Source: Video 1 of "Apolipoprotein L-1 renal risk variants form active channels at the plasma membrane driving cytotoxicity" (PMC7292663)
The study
The authors express three natural variants of human APOL1, a protein that forms ion channels in trypanosome parasites, in cultured cells. G0 is the common reference variant; G1 and G2 are associated with kidney disease risk. They ask what each variant does to ion levels and to the cells.

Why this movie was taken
It follows living cells after APOL1 is switched on. Flp-In TREX 293 (human HEK293-derived) stable lines were transfected with GCaMP6f (green, cytoplasmic calcium indicator, brighter when calcium rises) 24 h before imaging. DRAQ7 (red) is a cell death marker that enters cells that have lost membrane integrity. Rows: G2 top, G1 middle, G0 bottom. Left column: no doxycycline (not induced); right column: 50 ng/mL doxycycline, which induces APOL1. Widefield, one two-colour image every 10 min, from about 4.5 h after induction; the printed clock (h:min:s) runs from 04:25 to 31:34. Scale bar 50 µm.

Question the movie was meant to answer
Does inducing each APOL1 variant change cytoplasmic calcium, cell shape or membrane integrity, and if so, when and in what order?

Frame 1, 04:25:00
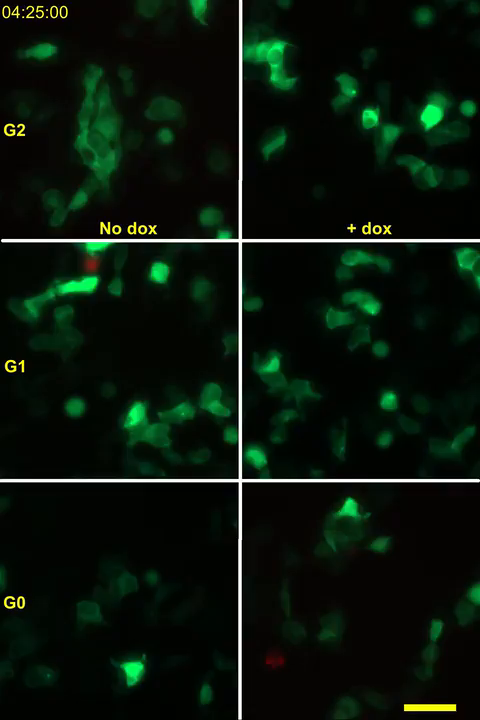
These HEK293-derived cells hold cytoplasmic calcium near 100 nM, about ten-thousand-fold below the medium, by pumping it out across the plasma membrane and into the ER. Doxycycline lifts Tet repression of the APOL1 transgene. The new protein enters the ER and, in other work, some of it reaches the plasma membrane, where a cation-permeable channel could let calcium and sodium run down their gradients. GCaMP6f should report the calcium, cell outline the water and cytoskeletal consequences, and DRAQ7, which binds DNA only once the membrane fails, the loss of integrity. The order of these signals separates an early ion leak from calcium that merely floods a dying cell.

At about 4.5 h, the induced cells of all three lines still resemble their uninduced partners: many are spread, angular or elongated and touching neighbours, with some rounded cells in both conditions. GCaMP6f varies widely from cell to cell even without doxycycline, so the few very bright cells, including one in induced G2, probably reflect uneven transfection as much as calcium; each cell's change over time will be the better measure. DRAQ7 marks just one obvious cell in uninduced G1 and one in induced G0, which looks like background death. APOL1 is probably still accumulating, with no clear variant effect yet.

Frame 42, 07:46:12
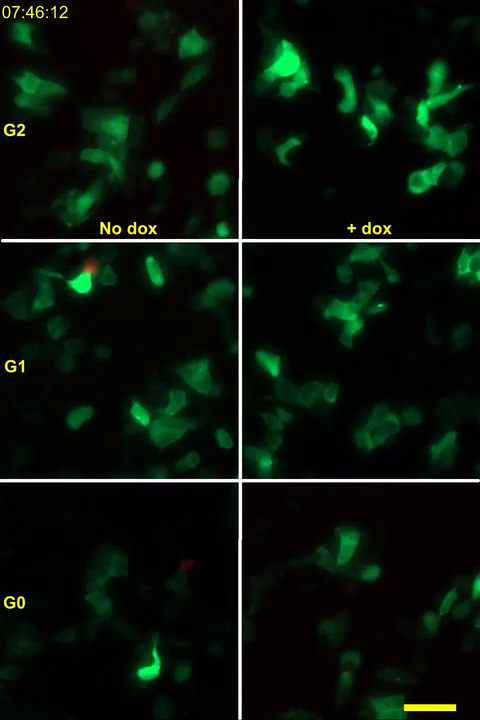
All three induced lines still keep their membranes intact and their shape and motility: cells keep extending, crawling and changing neighbours as the uninduced ones do, with no widespread swelling or DRAQ7 entry. In induced G2, the very bright round cell became two-lobed by about 05:35 and then two elongated cells, so it was most likely in mitosis. That corrects the earlier reading: rounding, which thickens the cell in widefield, probably added to its GCaMP6f signal.

Several spread G2 cells with doxycycline look somewhat brighter than at the start, perhaps an early calcium rise, though compaction or indicator accumulation could do the same; G1 and G0 show no comparable trend.

A cell in uninduced G0 shows what ordinary death looks like: it was round and brightening by 05:05–05:35, then lost GCaMP6f as DRAQ7 appeared there by 05:55. Calcium probably rose before its membrane failed, so this order alone cannot implicate APOL1. An APOL1 effect should involve many cells, only with doxycycline.

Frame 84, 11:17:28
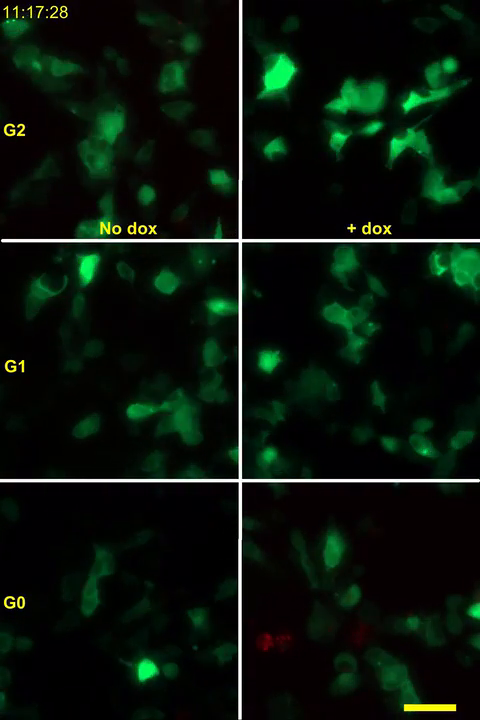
Induced cells still keep their membranes closed and their cytoskeletons working at about 11 h, so any APOL1 leak is still within what their pumps can handle. In G2 with doxycycline, cells keep crawling, regrouping and extending thin processes, and none takes up DRAQ7. Several, including the small isolated cell, look modestly brighter than before. That fits a slow calcium rise, but one central cell heaps up from about 09:06 and is a broad, soft-edged round body by 09:46, and contraction, added thickness or lifting off the dish could also change its GCaMP6f signal. Induced G1 shows only scattered brightening, mainly in one compacting cell and a cluster entering at the edge.

Two DRAQ7-positive clumps appear in induced G0 from about 08:06, one first seen at the field edge. Neither replaces a visibly bright cell, so they are probably dead or drifting cells rather than an APOL1 response.

Uninduced cells set the limits: a bright G0 cell retracted its process and rounded without DRAQ7, and a G1 cell became hollow, then crescent-shaped. Neither change alone is APOL1-specific.

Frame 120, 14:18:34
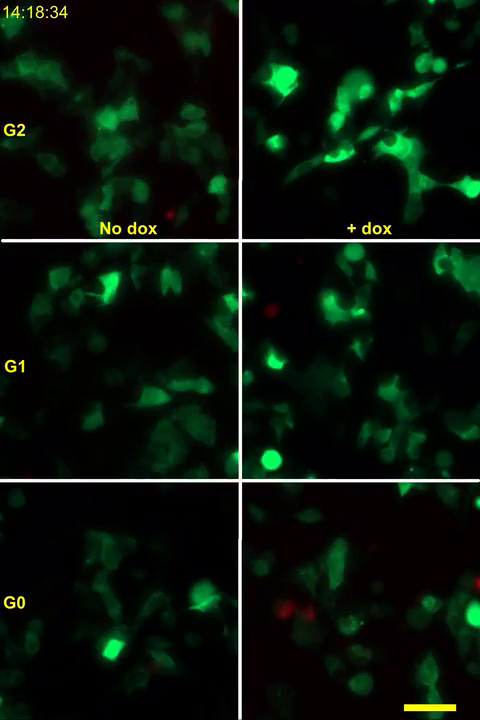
Calcium handling is probably beginning to slip in the induced risk-variant cells while their plasma membranes remain sealed. In G2 with doxycycline, several cells gain GCaMP6f signal, most clearly the edge cell, which brightens as it rounds up on a thin process, yet none takes up DRAQ7. Their neighbours still extend long processes, so adhesion and the cytoskeleton still work. G1 now shows a similar response in a few cells: one rounds into a very bright ball between about 12:48 and 13:18, and another compacts into a bright crescent. Mitotic rounding could explain the ball, and thickness adds to both signals.

Dark hollows in induced G2 and G1 cells could be vacuoles or unlabelled neighbours pressing in; uninduced G1 had one too. Most induced G0 cells change little.

The DRAQ7-positive body that appears in induced G1 by 12:48 has no bright predecessor, and uninduced G2 also gains one, so deaths remain at background. The bright uninduced G0 cell re-extends, then compacts again, showing that rounding is reversible.

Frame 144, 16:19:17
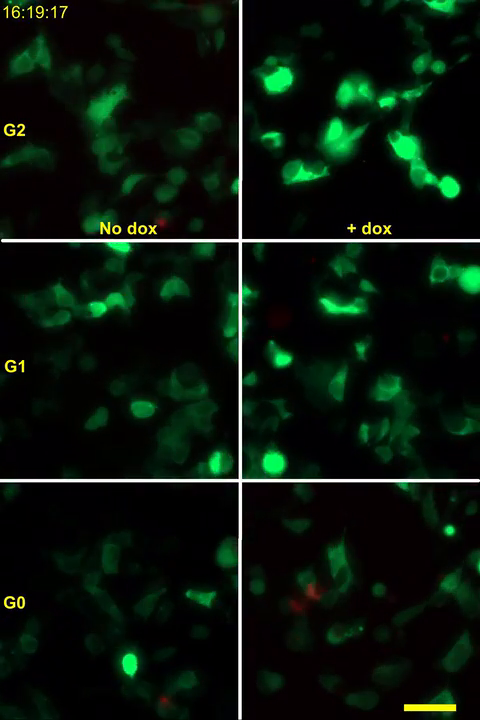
Induced G2 cells are now losing their spread shape while calcium handling appears to fail further, and their membranes remain sealed. The central branched cell pulls its body into a bright, compact mass between about 14:58 and 15:39. The edge cell alternates between oblong and round, and by 16:19 the long-tailed cell has shortened around a dark hollow. Sustained calcium could drive actomyosin contraction and weaken adhesions, with sodium and water entry adding swelling. A broad, soft-edged body appears around a compact bright cell within ten minutes, at 14:48. That is probably a loosely attached cell drifting in, so part of this field's gain in GCaMP6f is a newcomer rather than a calcium rise. No G2 cell takes up DRAQ7.

Induced G1 follows in fewer cells: a large spread edge cell becomes a bright ball between 14:38 and 14:58. The earlier ball has stayed round for about three hours without dividing, which weakens the case for normal mitosis. By contrast, an uninduced G1 cell rounds by 15:18, becomes two-lobed by 15:39 and then two cells, so it probably divided.

Most induced G0 cells remain dim and spread, despite one small bright body and persisting DRAQ7 debris.

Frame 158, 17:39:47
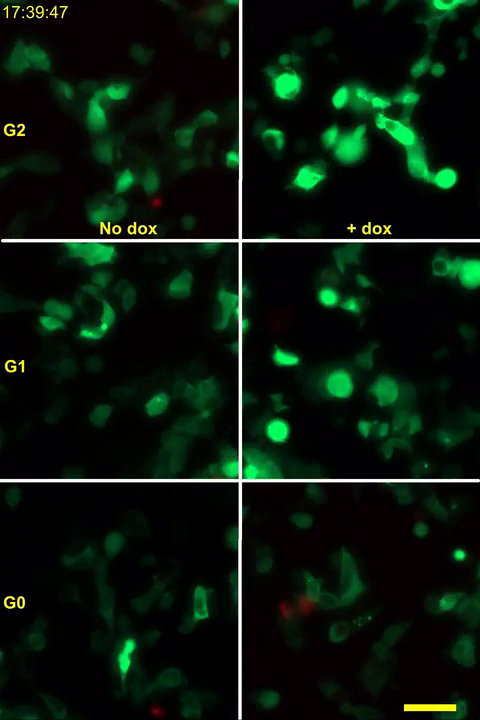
Calcium now appears to rise before shape collapses in induced G1 cells, while their membranes stay sealed. A central cell brightens sharply between 16:39 and 16:49 while still angular, then loses its corners and becomes a broad ball by 17:39. Rounding alone therefore cannot explain its GCaMP6f jump. A small angular cell nearby flares at 17:19 and is dim again by 17:39, probably a calcium transient it could still clear, though ten-minute sampling cannot give its duration.

A bright elongated G1 cell shortens into a ball by 17:19, and the central cell's neighbour also rounds. Sustained calcium probably drives contraction and loss of adhesion, and the balls' breadth suggests added water entry. The earlier ball remains round after more than four hours, without DRAQ7.

In induced G2, the central mass and formerly long-tailed cell compact further, but a linked pair still elongates. Induced G0 stays mostly dim and spread, while the rounded uninduced G0 cell re-extends, showing the recovery the G1 balls lack.

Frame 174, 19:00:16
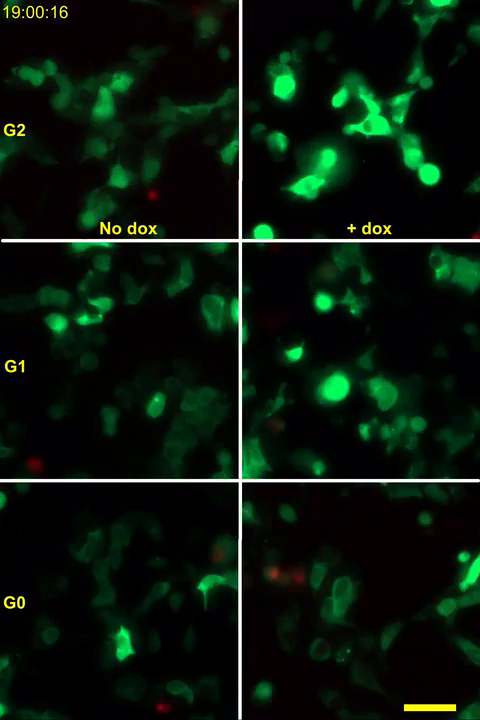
An induced G1 cell now probably completes the sequence: after staying rounded with strong GCaMP6f signal, its membrane fails. The lower-left ball still holds its indicator at 17:59, but by 18:09 most of that signal has gone, and by 18:20 faint DRAQ7 marks the same place. The cell would lose soluble GCaMP6f through the ruptured membrane while DRAQ7 reaches its DNA, so the signal loss reports lysis rather than calcium recovery. The central G1 ball stays bright and sealed, so rounding and rupture are separate steps. Rounding also reverses in this line: the large edge ball, round for about three hours, breaks into lobes at 17:59 and lies spread and dimmer by 18:40, either recovering or spreading after a late division. The central ball's neighbour regains an angular outline by 18:20. Both correct my claim that G1 balls do not recover.

In induced G2, the broad soft-edged body turns into a diffuse halo between 17:59 and 18:09, beside a compact bright neighbour. With no DRAQ7 there, it has probably floated out of focus rather than lysed. Another G2 cell spreads around a dark hollow, possibly its nucleus or a vacuole.

Uninduced G1 and G0 also gain DRAQ7-positive bodies, so one G1 death cannot establish a variant effect. Most induced G0 cells remain dim and spread.

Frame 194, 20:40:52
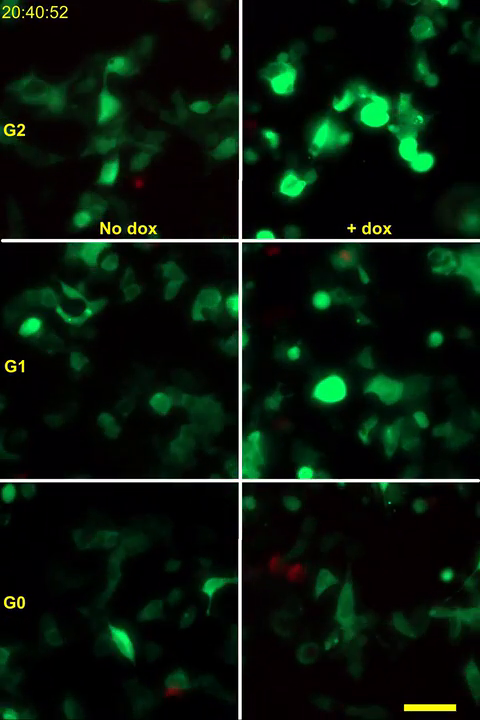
Induced G2 cells now move from contracting to rounding and probably swelling, with calcium still high and membranes sealed. The central cell with the dark hollow loses it by about 19:30, then draws in its extensions and becomes a broad, very bright ball by 20:20. The linked pair also rounds up. Ball-like breadth, rather than simple shrinkage, suggests that sodium and water enter as the cortex and adhesions give way, though a widefield view cannot measure volume. None of these cells takes up DRAQ7. The diffuse halo persists and shifts, supporting a detached, out-of-focus cell. A second floating halo enters beside the chain of cells with a faint DRAQ7 signal, so it probably includes a dead cell.

Induced G1 gives a clearer calcium event. A small, dim, angular cell up and right of the central ball brightens about fivefold between 20:00 and 20:10 as it rounds up, and stays bright. Its total signal rises too, which thickening alone would not do, so calcium probably surged as adhesion failed, too fast to order the two at ten-minute sampling. The central G1 ball brightens further yet stays sealed three hours after rounding. DRAQ7 strengthens near a dim upper G1 cell, but drifting debris could explain it.

Induced G0 cells stay mostly dim, and one elongates into a spindle, as does the bright uninduced G0 cell.

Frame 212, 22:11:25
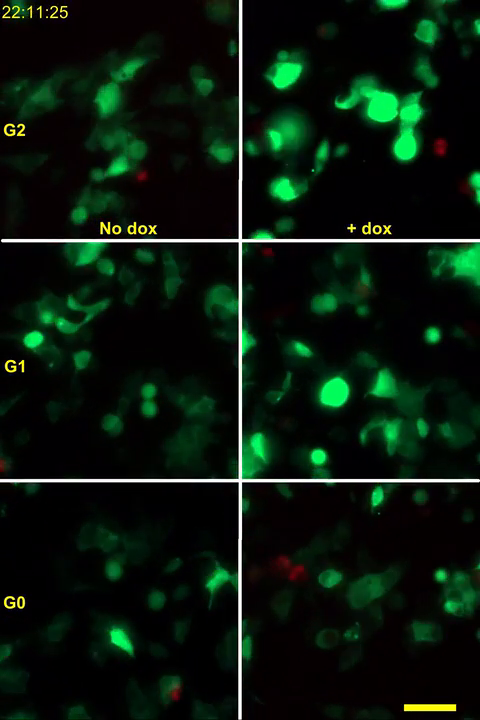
Induced G2 cells keep losing adhesion with calcium apparently still high, but most retain their membrane barrier. The diffuse halo drifts around the attached spindle-shaped cell, supporting a floating cell that still holds its GCaMP6f. The spread cell beside the central ball contracts into a compact, brighter body by about 22:11. One ball of the linked pair is no longer distinct after 21:51; it could have detached, slipped behind its partner or lysed, as no DRAQ7 marks its place. A DRAQ7-positive body appears nearby by 21:01, before that loss, so it is a separate dead cell. Near the top, a dim rounded G2 cell begins to show DRAQ7 from about 21:31 while keeping its weak GCaMP6f, perhaps a slow membrane leak or a dead cell lying against it.

In induced G1, the central ball stays bright and sealed over four hours after rounding. The upper ball, round since 17:19, splits into two lobes at 21:51 and loses about a third of its peak signal by 22:11 without DRAQ7 in it; late division or blebbing could do this, with some return of calcium control. An uninduced G1 cell rounds by 21:41 and is two cells by 22:11, a far briefer rounding. A small round G1 cell re-elongates. The upper DRAQ7 spot drifts past the dim cell, favouring debris.

Induced G0 cells mostly stay dim; the spindle spreads again.

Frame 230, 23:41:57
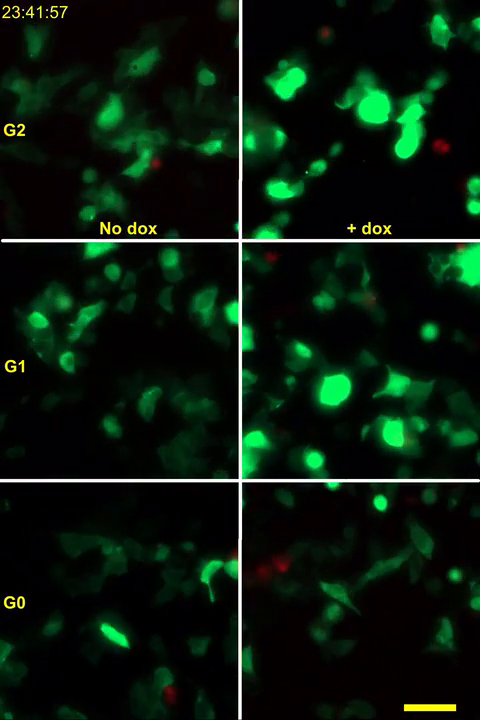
Induced G1 cells keep entering the calcium-high state while their membranes still hold, and not all of them round. The large edge cell that had re-spread brightens by about half since 21:11 while remaining broad and angular, so neither thickening nor loss of adhesion explains its GCaMP6f rise. The arched cell near the lower edge instead gathers its arms into a broad, much brighter body by about 23:11 and stays that way. Faint DRAQ7 passes beside it from about 22:21 while the cell keeps its indicator, favouring adjacent debris over lysis. The central ball remains sealed about six hours after rounding, yet its angular neighbour still extends processes, so the response differs widely between cells.

In induced G2, the central ball persists without DRAQ7 and the spindle-shaped cell shortens. The floating halo drifts over a dim cell at the edge and thins; that cell becomes very bright by about 23:21, probably another calcium rise, though the halo adds some light at first. The dim rounded cell near the top gains DRAQ7 steadily, roughly tripling since 22:01, with its weak GCaMP6f unchanged, so its membrane probably leaks slowly rather than bursting.

By contrast, the uninduced G1 daughter pair dims and flattens within 90 minutes, and induced G0 cells stretch into long spindles. Adhesion and cytoskeletal recovery therefore still work there, arguing against doxycycline itself causing the rounding.

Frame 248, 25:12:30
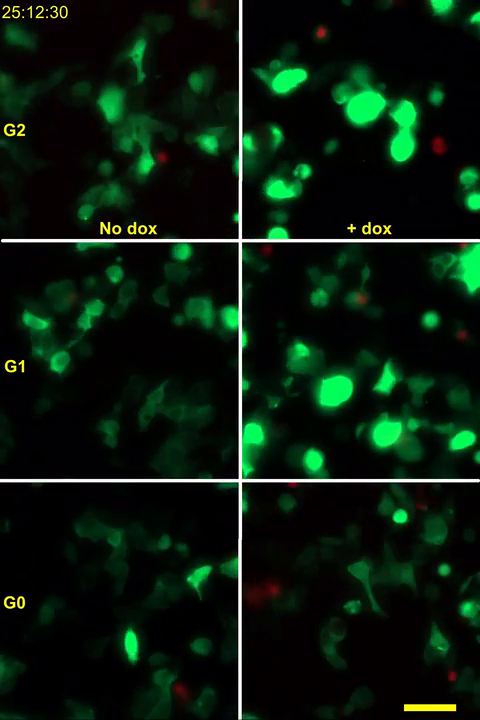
Calcium-loaded rounding keeps spreading among induced G1 and G2 cells, while the bright cells' membranes still exclude DRAQ7. In G1, a dim cell at the lower edge compacts and brightens steadily from about 24:12, and the formerly arched cell becomes a smooth, broad oval. That oval puts out a thin protrusion at 24:42 and has lost it by 24:52, perhaps a retraction fibre or a brief cortical herniation, yet it keeps its GCaMP6f. The central ball remains sealed over seven hours after rounding.

In G2, a spread cell near the top draws in between 23:41 and 24:12 and brightens, with short spikes around its rim, probably retraction fibres left where adhesions let go. The angular cell joined to the lower ball rounds up by about 24:42, leaving two balls in contact. The central ball becomes oval and probably wider, consistent with continued ion and water entry. The dim upper G2 cell keeps accumulating DRAQ7 in a compact central spot, probably its nucleus, so the one clear membrane failure here is in a cell that never became bright in view.

Induced G0 cells still remodel their cytoskeletons: one goes from spindle to block to long-tailed, and its neighbour spreads several arms. A small G0 cell becomes compact and mottled, so stress is not exclusive to risk variants. New DRAQ7 spots in G0 and G1 have no bright predecessor.

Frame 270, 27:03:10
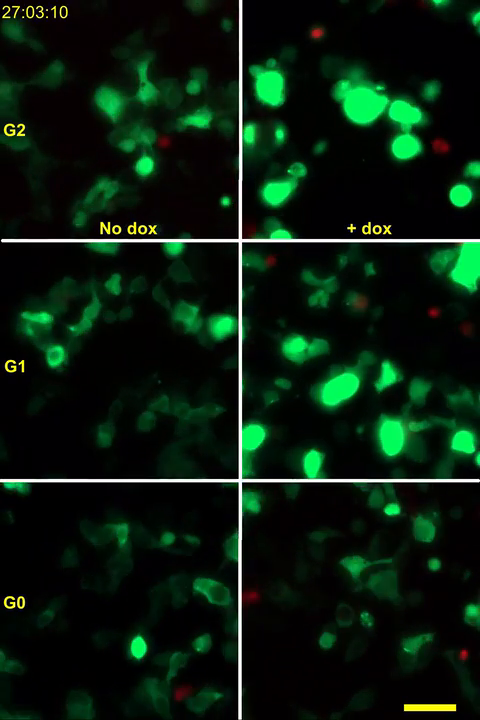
A second induced G1 cell now probably reaches membrane failure. The small, isolated round cell up and right of the central ball, which flared and rounded at 20:10, still holds GCaMP6f at 26:22, but at 26:33 that signal is gone and DRAQ7 marks its place. This is the fullest sequence so far in one cell: calcium rise with rounding, more than six hours with an intact membrane, then loss of soluble indicator as the dye reaches DNA within ten minutes. The switch itself looks like the death seen early in uninduced G0, so rupture is not variant-specific in form. The far brighter G1 balls stay sealed, so GCaMP6f brightness alone does not predict when a cell ruptures.

Induced G2 cells continue to round: the upper-left cell absorbs its process, becomes lobed by 26:22 and then broad, as contraction and probable water entry would produce. A smooth ball moves in from the edge, probably poorly attached. Neither takes up DRAQ7.

Induced G0 cells mostly stay dim and still retract and regrow processes. Uninduced cells again set limits: a G2 cell rounds on a thin fibre, possibly entering mitosis, and a G0 cell surrounds a dark hollow, so hollows are not variant-specific.

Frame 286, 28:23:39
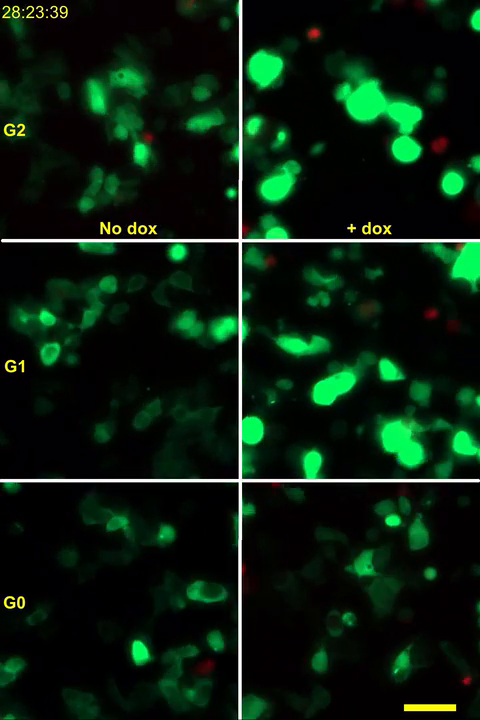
Induced G1 and G2 cells still carry bright GCaMP6f signal behind closed membranes, but their rounded state is mechanically unstable rather than fixed. The large lower G1 oval becomes blocky by about 27:43 and two broad, touching lobes by 28:23, while the central ball pinches into a waisted body. A cortex weakened by sustained calcium and swelling could herniate this way; late division, or a neighbour emerging from behind, would look similar. Neither loses its indicator or takes up DRAQ7. Nearby, an upper-left G1 cell brightens as it stretches into a spindle, so high signal does not require rounding.

In induced G2, the cell above the lower ball regains corners and presses against the central mass by 27:53, so some contractility and adhesion survive. The upper-left cell smooths into a broader ball, and the edge ball drifts inward, supporting weak attachment.

Induced G0 stays mostly dim: its tailed cell becomes a spindle, then angular. The mottled cell still excludes DRAQ7. The rounded uninduced G2 cell re-elongates by 27:43 without visibly dividing, weakening my mitosis suggestion.

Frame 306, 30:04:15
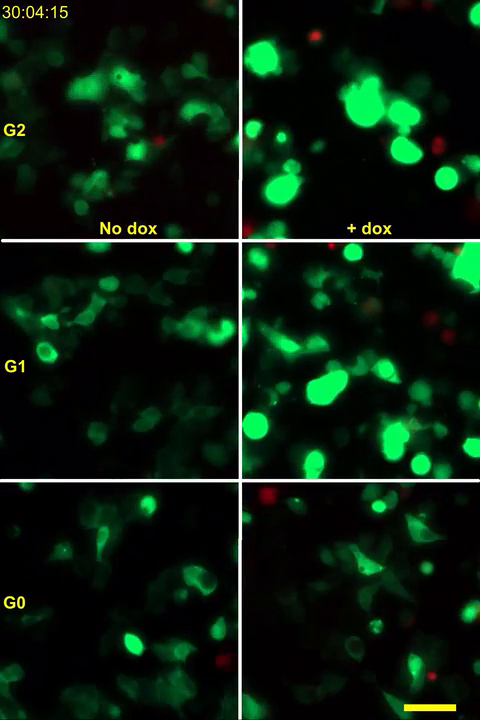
Induced G1 and G2 cells are mostly holding the calcium-loaded state rather than rupturing, and no bright cell loses its indicator to DRAQ7. In G1, the lower two-lobed body resolves by about 28:33 into a blocky cell and a separate smooth ball, both bright. So it was probably two cells parting, touching neighbours or daughters of a late division, and my cortical herniation reading now looks unlikely there. The central G1 ball loses its waist and returns to a broad oval without dividing, nearly twelve hours after rounding. A dim, soft-edged round G1 cell near the top becomes a very bright ball between 28:33 and 29:03, either a late calcium rise or a floating cell settling into focus. The upper-left spindle thins and dims but stays sealed, so it may be recovering calcium control, although flattening alone lowers the signal.

In G2, the central mass pushes up a lobe by 29:13, either a bulge or an overlapping cell, while the upper-left ball stays broad.

Induced G0 cells remain mostly dim and motile: the lower spindle crawls past its neighbour, and others sharpen into angular shapes. A DRAQ7-positive body drifts in from the G0 edge, so it is probably debris. Doxycycline and G0 expression therefore still permit normal adhesion.

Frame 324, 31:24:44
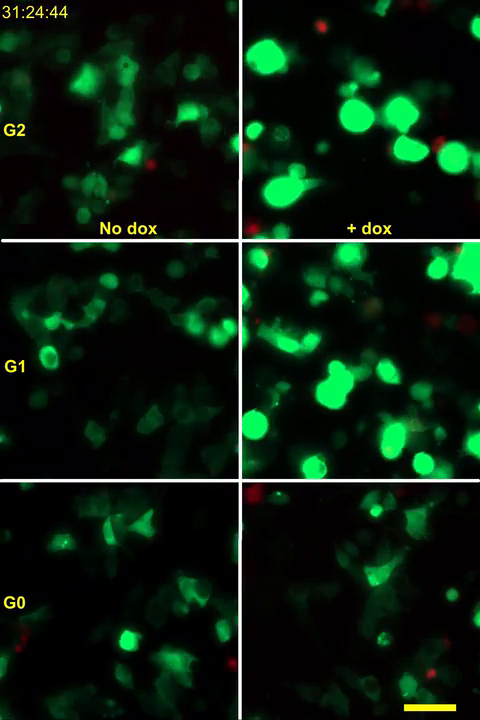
An induced G2 cell probably fails now: a small, bright, compact body left of the central group loses about two-thirds of its peak GCaMP6f between 30:14 and 30:24 and is a faint ring by 30:34, then turns granular. A dim round outline already surrounded it, so this looks like loss of a bright body from within or above a broader dim cell, not ballooning. Leakage of soluble indicator would be this abrupt, yet no DRAQ7 appears by 31:24, so a nucleus-free fragment or a cell moving away remains possible.

The larger calcium-loaded cells still hold their indicator, and new G1 cells join them. A dim cell beside the large edge cell becomes a bright ball between 30:04 and 30:24. The central ball gains a second lobe as a dim neighbour already touching it brightens by about 30:44, without DRAQ7, so the lobe is probably another cell rather than a herniation. The central G2 lobe separates from a smooth ball by 31:04, favouring an overlapping cell over the bulge I allowed. The lower-left G2 cell extends a tapered process, so some cytoskeletal function survives, while the loose edge ball drifts against a DRAQ7-positive body and looks broader, through swelling or focus.

Induced G0 cells remain mostly dim and motile, while a bright uninduced G0 cell spreads into a triangle.

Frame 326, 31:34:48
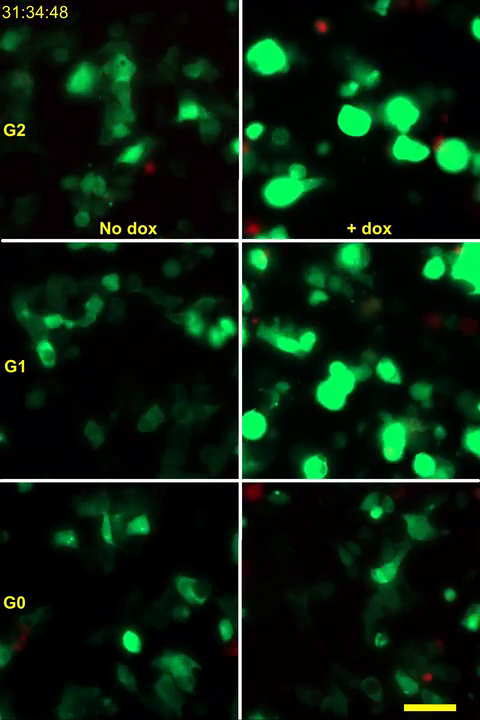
Induced G2 and G1 cells end the movie with GCaMP6f signal still high and membranes mostly closed, so the APOL1 response has gone much further in calcium and shape than in rupture. Little changes in these ten minutes. The smooth central G2 ball flattens on one side and gains a corner, so its cortex still deforms, by contraction or renewed contact. The lower-left cell keeps its tapered process, and the G1 two-lobed body stays joined; none takes up DRAQ7. The dim granular G2 ghost still lacks DRAQ7 an hour after losing its bright signal, whereas the G1 lyses showed dye within about 20 minutes, which weakens my reading of it as a lysed, nucleated cell. Faint new DRAQ7 spots in G2 have no bright predecessor.

Induced G0 cells remain mostly dim and spread, and uninduced cells still reshape. Across the movie, brightening preceded or accompanied rounding, with rupture late and rare. That fits a risk-variant cation leak, though GCaMP6f reports cytoplasmic calcium whether it enters from outside or leaves the ER, and in other HEK293 work G1 raised it by ER release [PMC10904047].

